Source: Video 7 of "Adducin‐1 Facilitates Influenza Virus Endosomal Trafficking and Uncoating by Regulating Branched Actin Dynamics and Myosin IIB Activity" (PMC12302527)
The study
The authors knock out ADD1 with CRISPR/Cas9 in cultured pig kidney PK-15 cells and test what ADD1 does in the early steps of influenza infection and in the organisation of the actin cytoskeleton.

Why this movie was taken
To watch virus particles and actin filaments together in living cells. GFP-lifeact (green) labels F-actin; the virus (swine H1N1 strain HuB/H1N1, MOI 50) is labelled with quantum dots emitting at 605 nm (red). Layout: wild-type cells on the left half, ADD1-knockout (ADD1-KO) cells on the right half; uninfected controls on top, virus-infected cells below. Each condition has two views: fluorescence at left, and fluorescence overlaid on the transmitted-light DIC image at right. White arrows are drawn on the two infected fluorescence views. Confocal imaging at 1 h post infection, one frame every 5 s for about 5 min; printed clock in h:min:s. Scale bars 10 µm.

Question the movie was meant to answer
How do virus particles move relative to F-actin in cells with and without ADD1?

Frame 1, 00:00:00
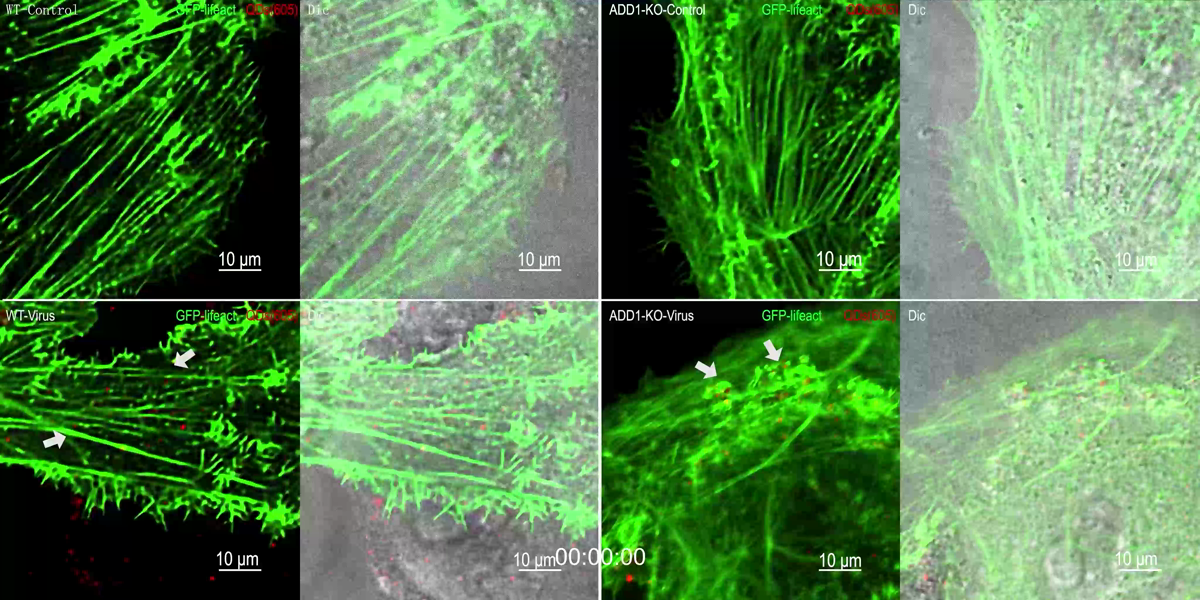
Influenza particles are one hour into entry, at the stage where they must get past the cell's actin cortex. In epithelial cells, influenza haemagglutinin binds surface sialic acids, and endocytosis or macropinocytosis takes the virus in. Actin can help bend and cut the membrane and, with myosins, carry vesicles inward before microtubules take over, but a dense cortex can also hold them up. Adducin-1 caps fast-growing filament ends and links actin to spectrin beneath the membrane, so the knockout tests whether that organisation affects virus movement.

Lifeact shows long, straight stress fibres in both uninfected cells, so PK-15 cells can build contractile bundles without ADD1. The infected wild-type cell also keeps long parallel fibres and carries short actin spikes along its edges; its few quantum-dot particles are scattered, some near fibres, while others lie over a neighbour with little or no lifeact signal. In the infected knockout cell, clumped and curled actin sits among finer, hazier filaments, and many particles lie in or beside these clumps, including at the arrows. The clumps could be trapping virus, forming around it or simply marking ruffles. Overlap here cannot separate bound from internalised virus, and one cell per condition cannot establish an ADD1 effect; movement is still to be seen.

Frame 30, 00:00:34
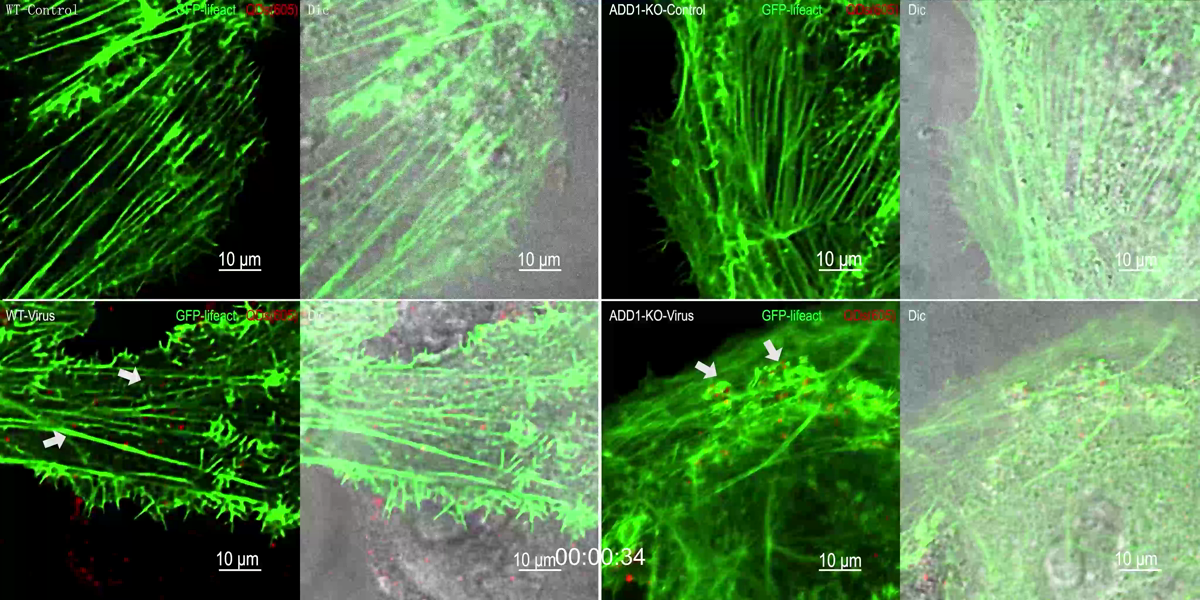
Some virus in the infected wild-type cell is already shifting relative to its actin, while the actin framework in all four cells largely keeps its layout over these 34 s. A particle that overlapped the thick stress fibre slides about 1.7 µm to the fibre's edge, as though loosening from it, and another deeper between the upper fibres starts to move by about a micrometre. Both steps are far slower than a microtubule run, so short myosin-driven steps or a tethered vesicle swinging free would fit. Most other wild-type particles, including the brightest one between the long fibres, stay put.

The authors' upper arrow jumps about 8 µm from a particle overlapping an actin spike near the cell edge to the area just ahead of that shifting particle. The first spot is still on its spike after the arrow leaves, so the arrow marks a second particle rather than a long jump by one.

In the infected knockout cell, the clumps keep their shape and the particles at both arrows stay in or beside them. That fits virus held by dense actin, but equally virus bound to the surface or in vesicles that have not yet met a motor.

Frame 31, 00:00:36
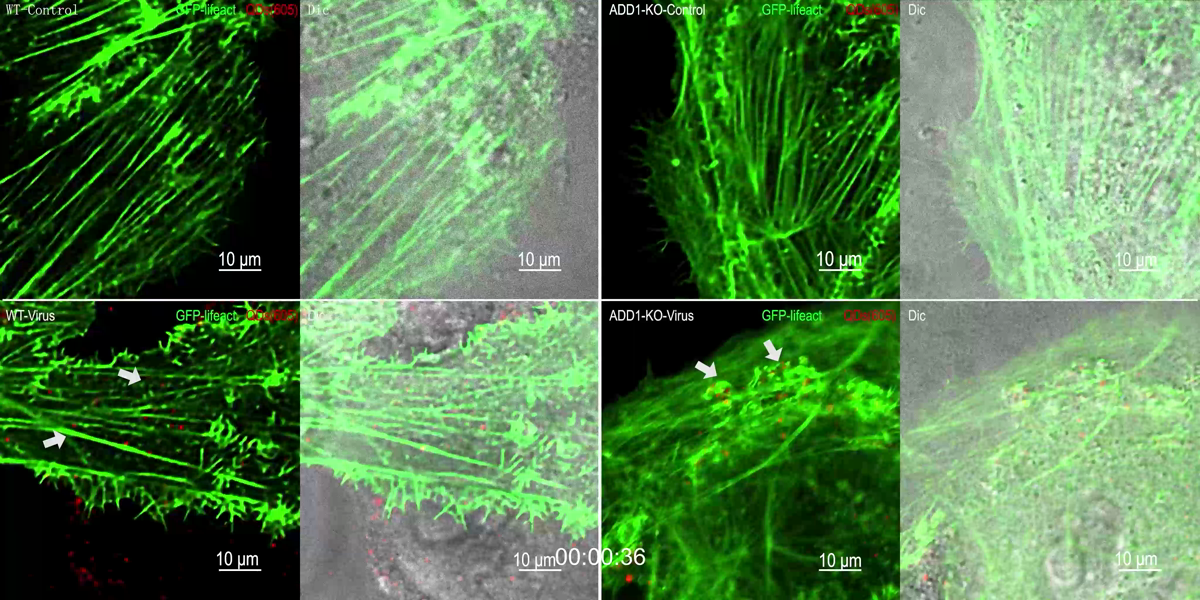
No change in virus or actin can be judged over these 2 s, because no new exposure falls between them at 5 s sampling. The infected wild-type cell still has one particle poised at the edge of the thick stress fibre and another just displaced between the upper fibres, and the infected knockout cell still has its particles in and beside the same clumps. Small differences in faint spots, including those over the wild-type cell's neighbour, therefore cannot be movement.

The sampling also sets what can be seen at all. In other cells, influenza on microtubules travels at up to 1 to 2 µm per second [PMC7371231], so one run would carry a particle 5 to 10 µm between exposures and break its track. Slower, actin-dependent steps of a few tenths of a micrometre per exposure can be followed, and the wild-type shifts seen so far are of that kind. Trapping by the knockout cell's actin remains unproven.

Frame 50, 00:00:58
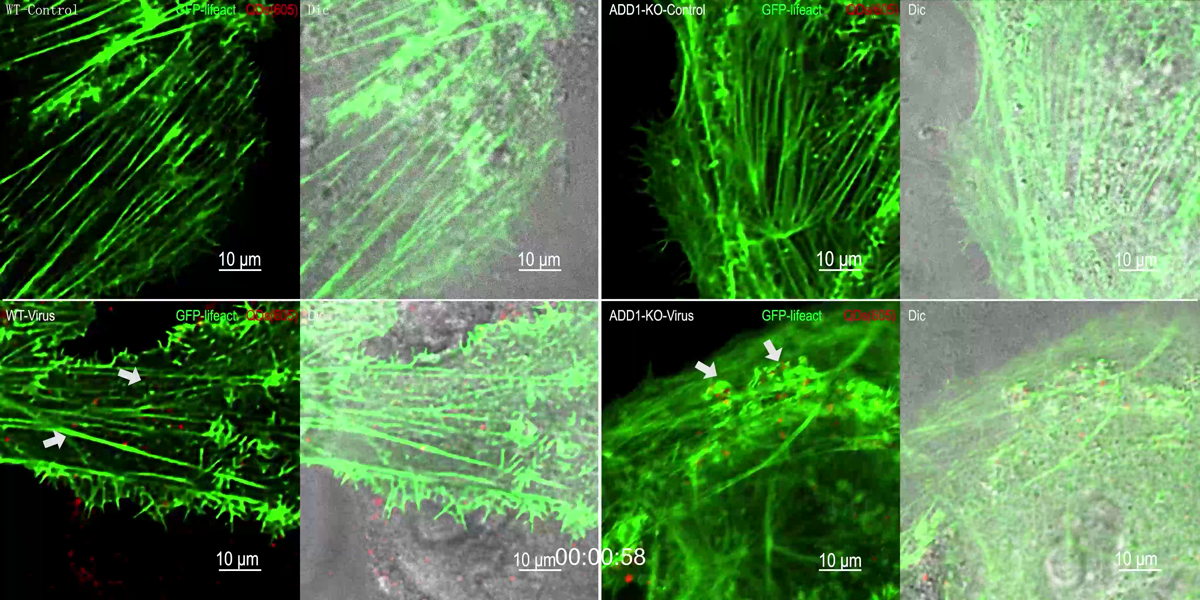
A virus particle in the infected wild-type cell travels deeper between the upper stress fibres, covering about 1.7 µm over the first 15 s and continuing the shift that began just before. Its pace, roughly 0.1 µm per second on a steady heading, is too slow for a sustained dynein run and suits a short myosin-driven step, or a vesicle drifting through gaps in the actin. A fainter particle between the middle fibres also creeps along them by about a micrometre. The brightest wild-type particle and the one now at the thick fibre's edge stay within about half a micrometre, so movement is not general.

In the knockout cell, every bright particle in and beside the unchanged clumps keeps its place to within a fraction of a micrometre. Tethering through surface receptors, cortex or docked vesicles would each explain this. The contrast is a first hint of a mobility difference, but rests on very few wild-type particles in one cell.

The wild-type edge spikes neither lengthen nor shorten clearly, so they are probably stable protrusions or retraction fibres that are not visibly drawing virus inward.

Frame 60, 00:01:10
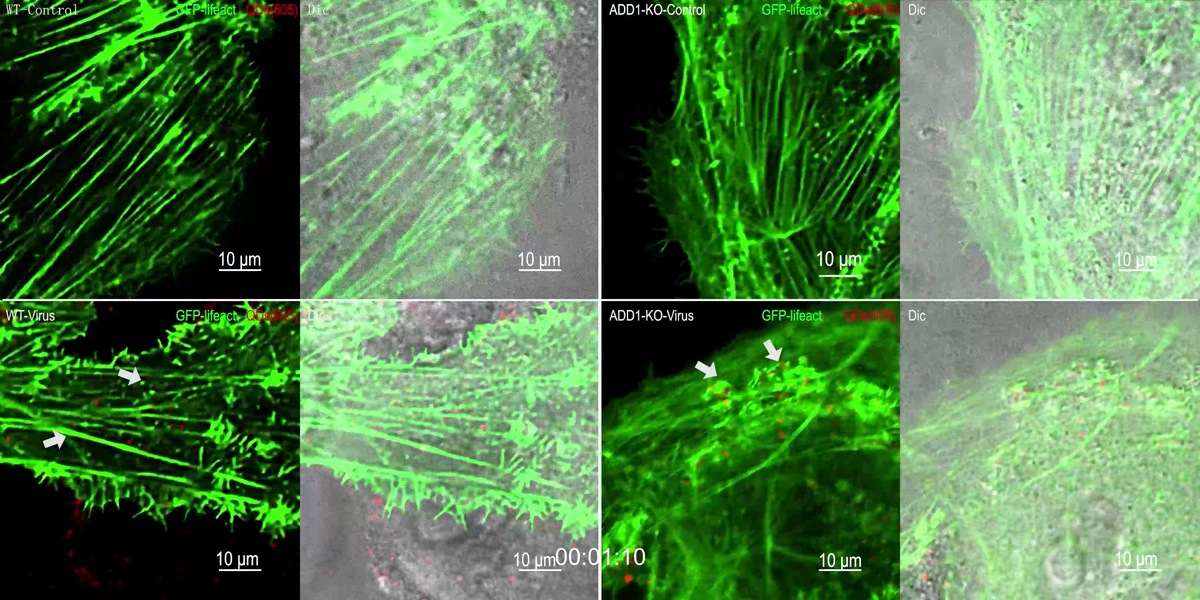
The virus that slid off the wild-type cell's thick stress fibre now separates from it more clearly, moving about another micrometre away over these 12 s. It overlapped the fibre at the start and now lies beside it, so actin is probably losing its hold on the particle or its vesicle, although a focal section cannot show contact in depth. A dimmer particle between the middle fibres creeps further along them by roughly a micrometre, while the one near the upper arrow has stopped after its earlier step. Such stop-and-go movement suits a vesicle that engages a motor briefly, then is held again.

In the knockout cell, the particles in and beside the actin clumps keep their places, and the clumps keep their shape. This adds to the hint that virus detaches from actin more readily in the wild-type cell and is held in the knockout. It remains weak, because few particles move and the cells' actin architectures differ before any ADD1 effect is considered.

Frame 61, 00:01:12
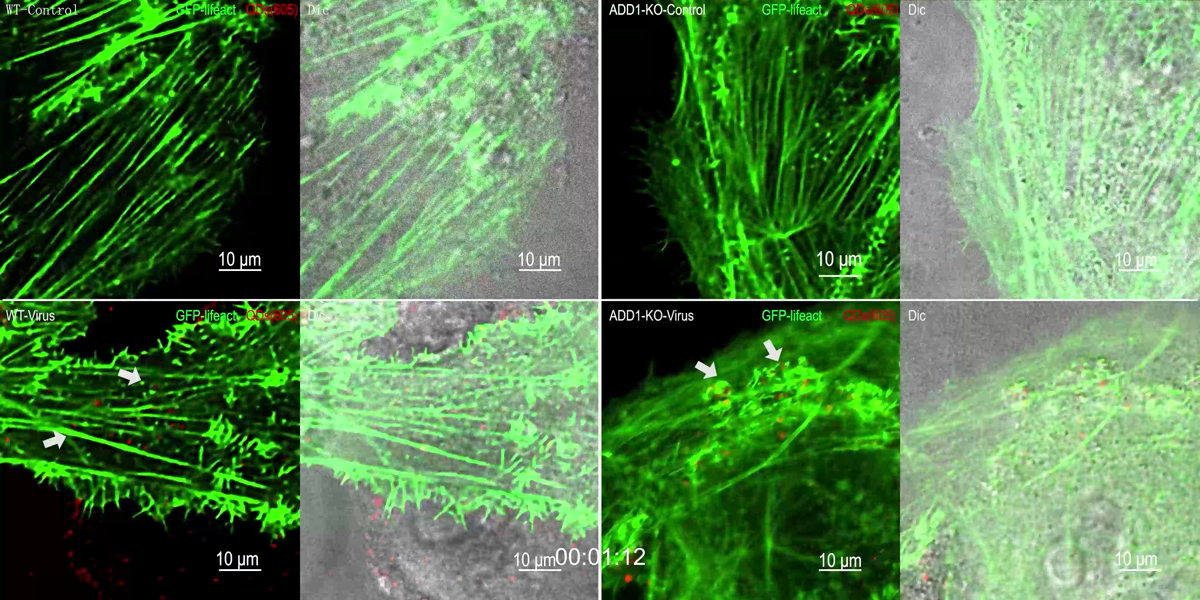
The virus and actin cannot be compared across these 2 s, because both moments show the same exposure. In the wild-type cell, the particle just beyond the upper arrow and the one beside the thick stress fibre are in the same places, so neither makes a fast hop here, and there is no sign of microtubule-speed transport. The brightest particle and its companion between the fibres also hold.

The picture so far is of two wild-type populations: most particles are held, while a few have made slow steps of 1 to 3 µm between pauses. In other cells, endosomes carrying influenza first make slow, restricted movements with actin near the plasma membrane, before dynein takes them quickly toward the nucleus [PMC7020094]. The wild-type steps resemble that first stage, though whether these particles are inside vesicles is not reported here. The knockout cell's particles have made no comparable step.

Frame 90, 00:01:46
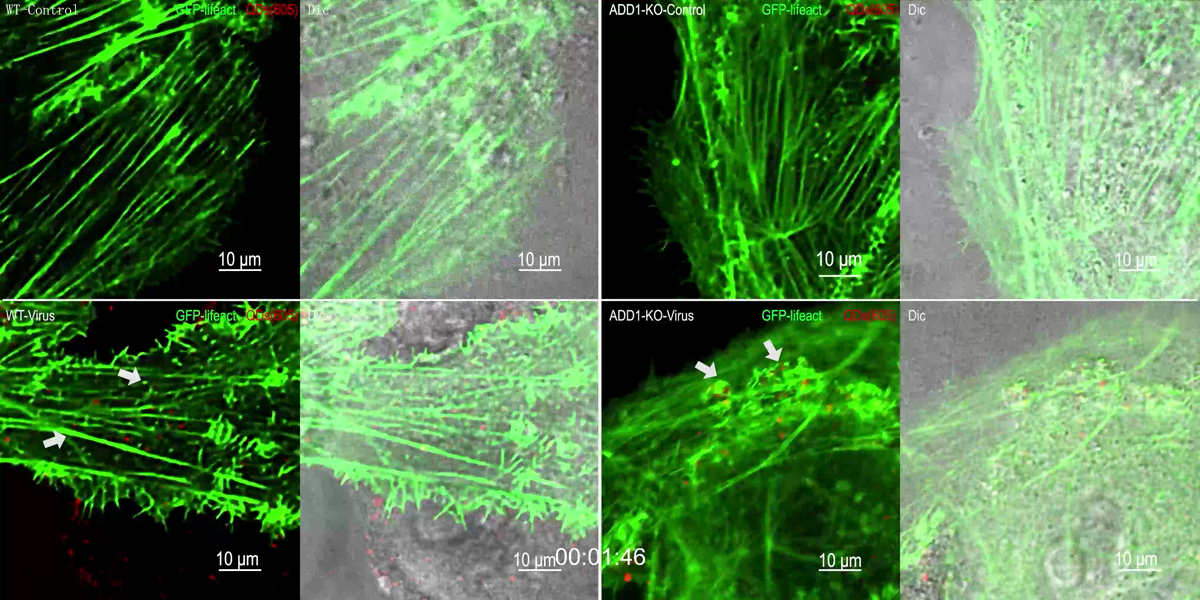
A dim virus particle in the infected wild-type cell creeps along the middle stress fibres for about 2 µm over these 34 s, continuing in the direction it took before. At roughly 0.1 µm per second, parallel to the bundles, it could be carried by myosin along actin or guided passively in the channel between them. The particle that left the thick fibre settles clearly beside it, shifting only about 0.7 µm, and the one near the upper arrow barely moves while it dims, perhaps by sinking out of the focal plane.

Other wild-type particles, including the brightest between the fibres, keep their places, so slow movement is confined to a minority. In the knockout cell, all the bright particles in and beside the actin clumps hold still. Receptor attachment, the cortex or docked vesicles could each restrain them, and creeping over surface sialic acid by less than about half a micrometre would be missed. The mobility difference is therefore growing, but is still based on a few particles in one cell of each genotype.

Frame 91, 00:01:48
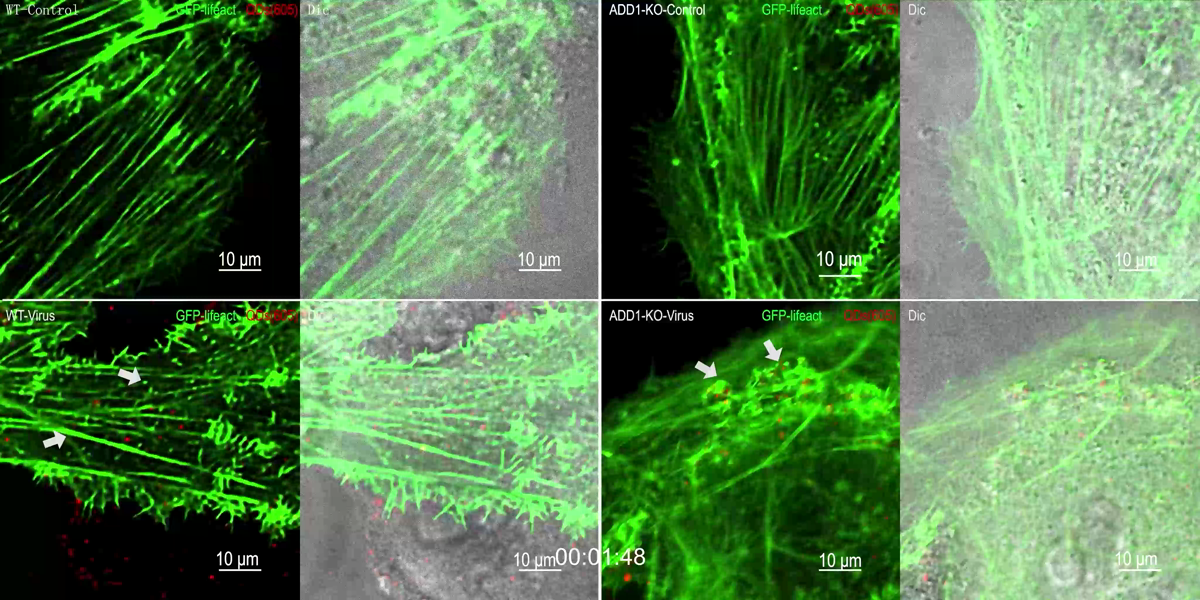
Virus in the knockout cell is held in place whether or not it touches dense actin, so the clumps cannot be the only thing restraining it. No new exposure separates these 2 s, but since the start the particles below the clumps, a faint one over an actin-poor part of the cell and those at the right-hand arrow have all stayed within about a micrometre. Attachment to surface sialic acid, or vesicles without an engaged motor, would probably explain this better than trapping by clumps alone, although fine cortex too dim to see could still contribute.

At the left-hand arrow, several particles stay grouped beneath a rounded actin patch roughly 6 µm across. That could be a ruffle or a macropinocytic cup, but the patch has neither closed nor moved inward, so uptake is not shown. Meanwhile the wild-type cell has released a few of its particles to move 1 to 3 µm, which makes the uniform stillness of the knockout's more notable.

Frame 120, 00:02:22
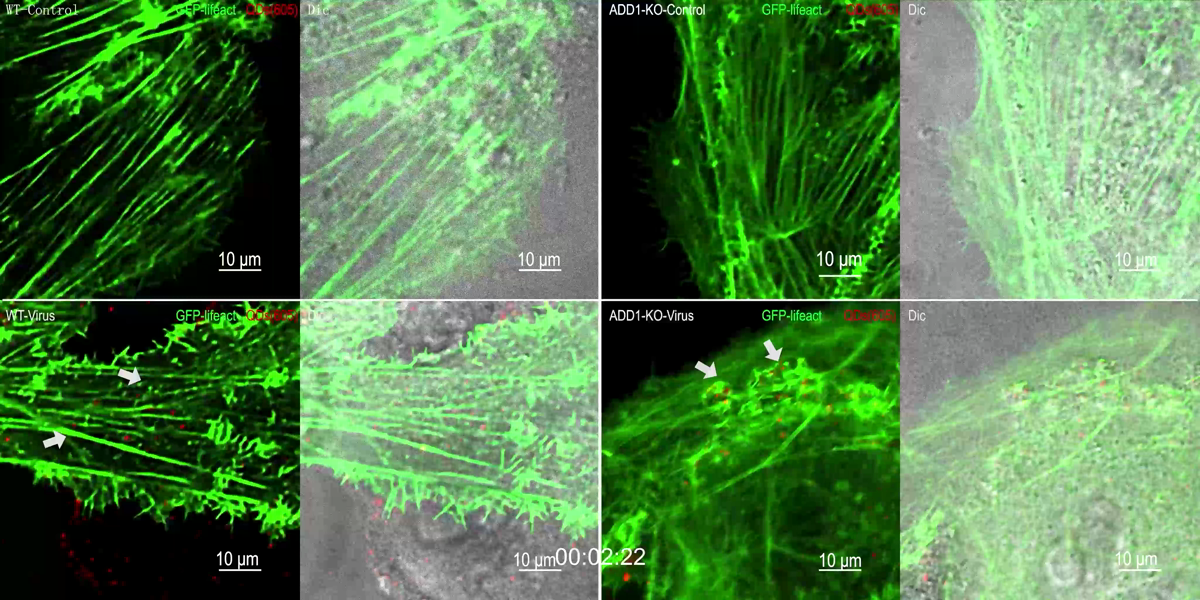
The virus particle near the infected wild-type cell's upper arrow moves again, reappearing about 4 µm deeper among the fibres within these 34 s. It heads the same way as its earlier step, fading in transit and brightening where it stops, so it is probably one particle that left the focal plane briefly; a gap of several exposures leaves some doubt. Averaged over the interval, this is only about 0.1 µm per second, although a faster burst could hide in the gap. Another dim particle finishes its slow creep along the middle fibres, while the brightest ones stay put.

The knockout cell's particles hold their places at both arrows and below the clumps. Its rounded actin patch neither closes nor spreads, although it looks slightly more open. Macropinocytic cups in other cells usually close within a minute or two, so a stable actin aggregate is more likely than an active cup.

The uninfected knockout cell's thin margin loses lifeact signal and its dark, probably nuclear region widens, while its central fibres persist. Rising focus would do this, so actin loss is not established. Neither knockout cell shows the filament extension that lost capping might allow.

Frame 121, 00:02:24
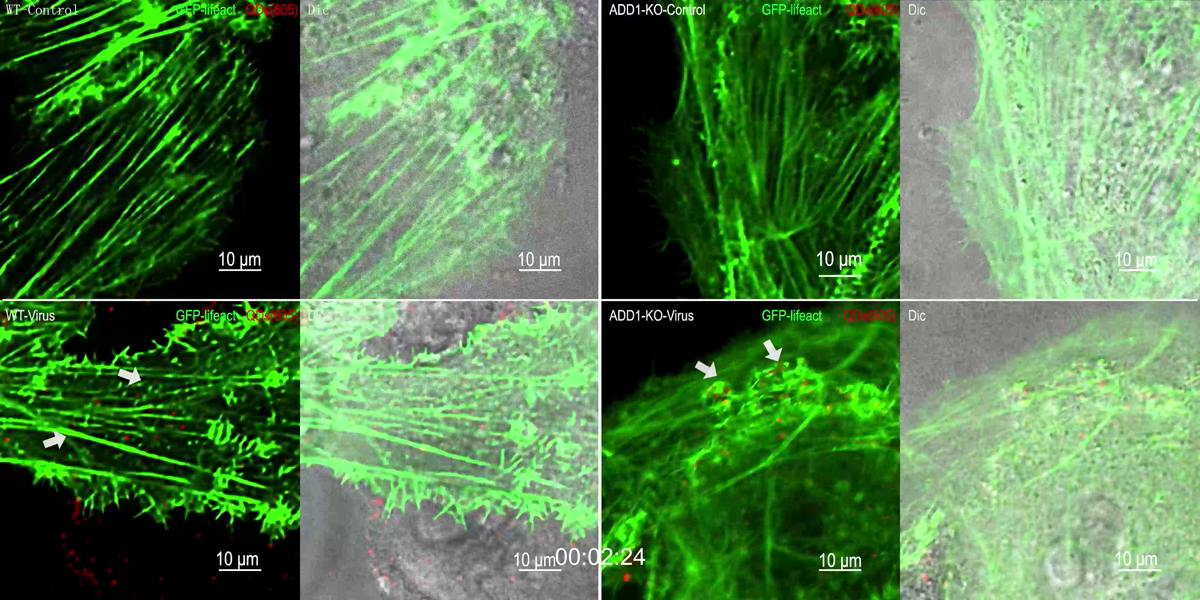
The infected cells show nothing new over these 2 s, which fall within a single exposure. One faint knockout particle beside the lower branch of the clumped actin and some dim spots over the wild-type cell's neighbour look brighter, but image compression is the likely cause, so this says nothing about quantum-dot blinking.

The wild-type particle that moved deeper among the upper fibres is now at rest there, and the knockout particles under the rounded patch, at the right-hand arrow and below the clumps are where they were at the start. In other cells, influenza particles often pass through a slow, actin-dependent stage near the surface before a fast dynein-driven run toward the nucleus [PMC7020094]. The wild-type cell's pauses and slow steps fit that early stage. The knockout particles may be arrested in it, or still be outside the cell; their position alone cannot tell which.

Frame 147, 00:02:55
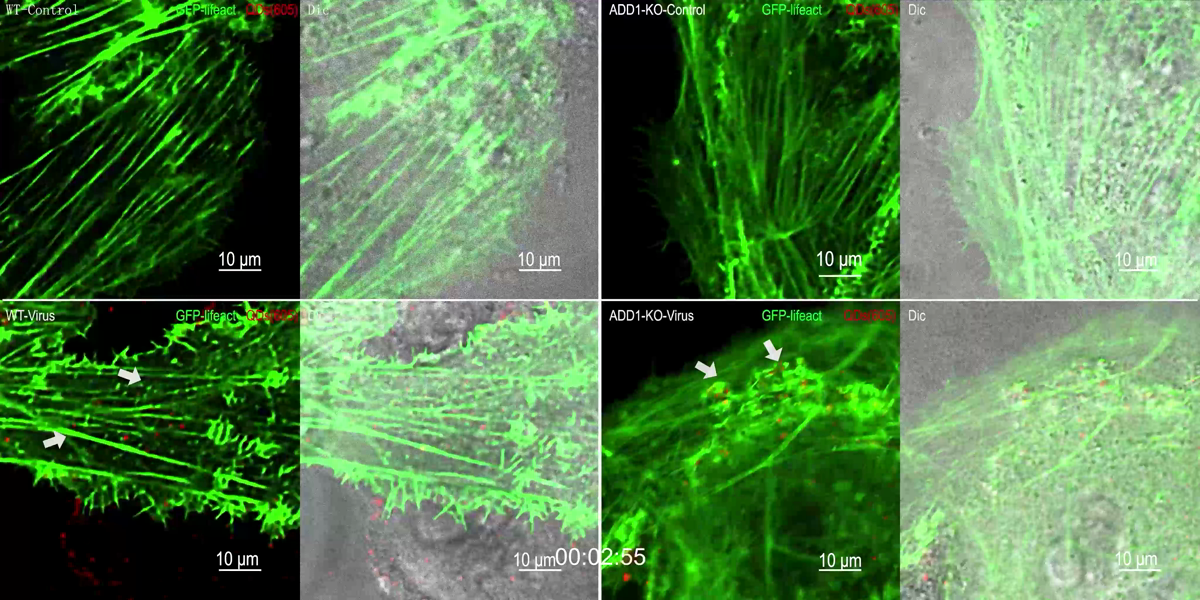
The virus pauses in the infected wild-type cell for most of these 31 s, and stays confined in the knockout. The wild-type particle that had moved deeper among the upper fibres rests at its new position, and another small one between the lower fibres shifts by only about a micrometre. The knockout cell's particles hold their places under the rounded actin patch, at the right-hand arrow and below the clumps. Over the wild-type cell's neighbour, many dim spots fade while a few brighter ones near its edge remain, which suggests focus or blinking rather than transport.

For the knockout particles, nearly three minutes of stillness outlasts most clathrin-coated pits in other cells, which usually pinch off within one to two minutes, so they are probably not in active pits. At one hour, some could instead sit in late endosomes, or the dots could mark envelopes left after fusion. Stillness alone therefore cannot show that actin is blocking entry, but by now several wild-type particles have left their starting places and no bright knockout particle has moved comparably.

